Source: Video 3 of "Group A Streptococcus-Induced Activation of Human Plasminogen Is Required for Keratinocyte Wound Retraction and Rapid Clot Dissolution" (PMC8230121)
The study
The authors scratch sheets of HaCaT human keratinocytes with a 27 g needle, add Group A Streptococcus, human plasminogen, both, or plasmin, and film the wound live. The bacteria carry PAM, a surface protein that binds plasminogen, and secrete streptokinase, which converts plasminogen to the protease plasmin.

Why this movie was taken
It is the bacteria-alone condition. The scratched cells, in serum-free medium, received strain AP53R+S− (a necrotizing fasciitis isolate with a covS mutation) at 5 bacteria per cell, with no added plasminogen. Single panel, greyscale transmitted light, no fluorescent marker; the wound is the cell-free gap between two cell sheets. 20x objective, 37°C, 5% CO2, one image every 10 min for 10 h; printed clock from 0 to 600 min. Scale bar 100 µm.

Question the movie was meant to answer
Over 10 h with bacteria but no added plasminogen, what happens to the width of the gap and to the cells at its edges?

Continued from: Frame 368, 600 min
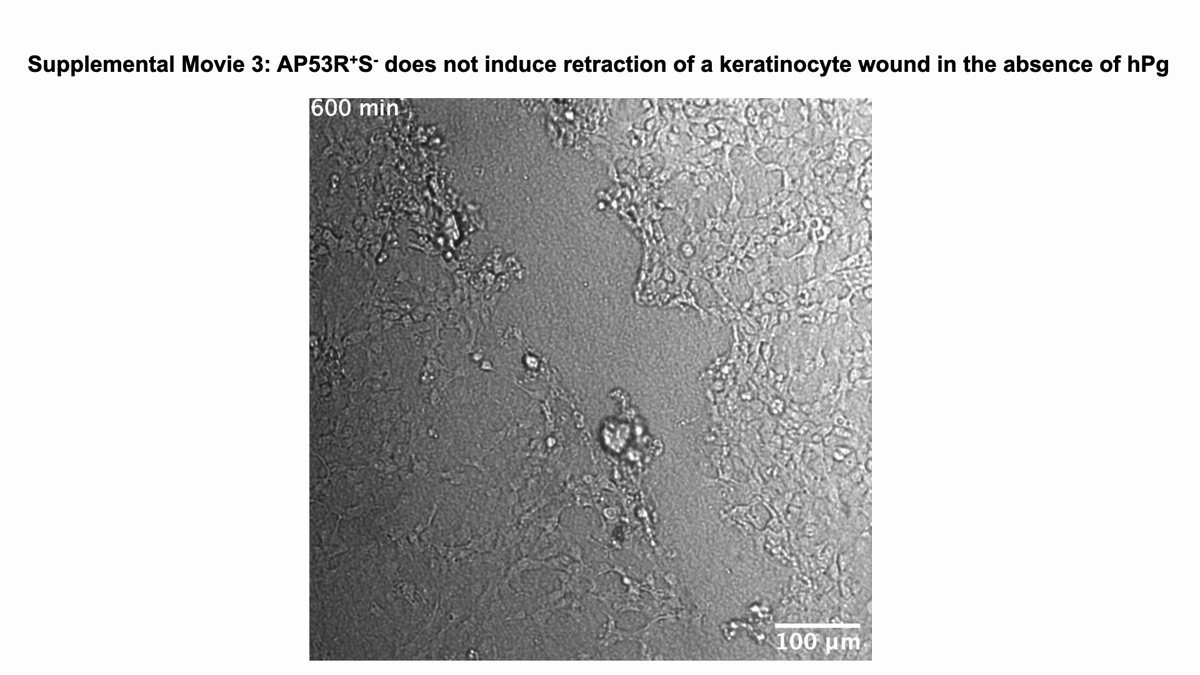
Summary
Scratched HaCaT sheets balance actomyosin tension against cell-cell and matrix adhesion. Here Group A Streptococcus acted without added plasminogen, so little plasmin was expected. Both attached margins stayed anchored for 10 h. Early on, needle-loosened cells compacted, loose bodies drifted in the gap, and one cell probably divided (90-100 min). Between about 100 and 200 min a broad, thin front of flat cells spread into the gap at the lower end of the largest heap's margin, then became spindle cells; no front formed elsewhere. Specks in the gap rose about tenfold by 200 min, most likely bacterial growth. Two probable deaths developed between 110 and 200 min. Behind the heap, thin areas enlarged from 100-200 min into bare spaces with smooth arcs by 350 min, and the opposite sheet perforated too. Contacts were probably failing locally while surviving anchors held the tension. Between 430 and 510 min some border cells lost their spread shape, and two cells split at 540-550 min. Outlines faded late, through injury, focus, or bacteria lying over the cells.

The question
Over 10 h the gap neither widened consistently nor closed. The jutting corner stayed within a few µm, and the middle of the gap stayed near 190-200 µm. Changes elsewhere were local. The gap widened by roughly 40-60 µm near and below the upper clump of the largest heap's margin, where loose cells compacted and shifted. It narrowed from roughly 185 to 100-115 µm at the lower end, where cells spread. Edge clumps compacted, some border cells rounded, and the tissue behind perforated. The movie answers clearly that there was no sheet-wide retraction; in the companion movie with bacteria plus plasminogen the sheets do pull back, mainly after 400 min. It cannot by itself blame the bacteria for failed closure or perforation, because the companion movie with plasminogen but no bacteria also fails to close, opens round spaces and accumulates rounded cells. Each condition is one movie, and that control contains plasminogen, so a control with neither would be cleaner.

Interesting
First, the sheets perforate from within while their wound margins hold (200-600 min). The same pattern without bacteria points to serum loss, scratching or sheet tension as sufficient causes, though bacteria may add to it. Some spaces hold hazy, nucleus-sized ovals, so thin cells may remain there. The pattern is clear, the cause uncertain. Imaging E-cadherin, paxillin and myosin, with serum restored or a myosin inhibitor, would test this.

Second, probable divisions occur beside probable deaths. The split at 90-100 min is well supported, and the one at 550 min beside the bare space is plausible. The cell that split at 540 min had been round for almost five hours, against about 50 min for mitosis in HeLa cells (PMC3180452), so delayed mitosis or late collapse are both possible. A histone reporter with a membrane-permeability dye and a caspase sensor would distinguish these fates.

Third, the gap's fine texture grows about sevenfold over the movie and levels off after about 520 min. It also rises, later, in two companion movies with bacteria, but stays nearly flat without them. Bacterial growth is therefore likely, yet a dense bacterial layer did not make the margins retract. Whether toxins or nutrient depletion contribute to the cell damage is open. Fluorescent bacteria, colony counts and pH measurements, with filtered supernatant as a comparison, would test it.

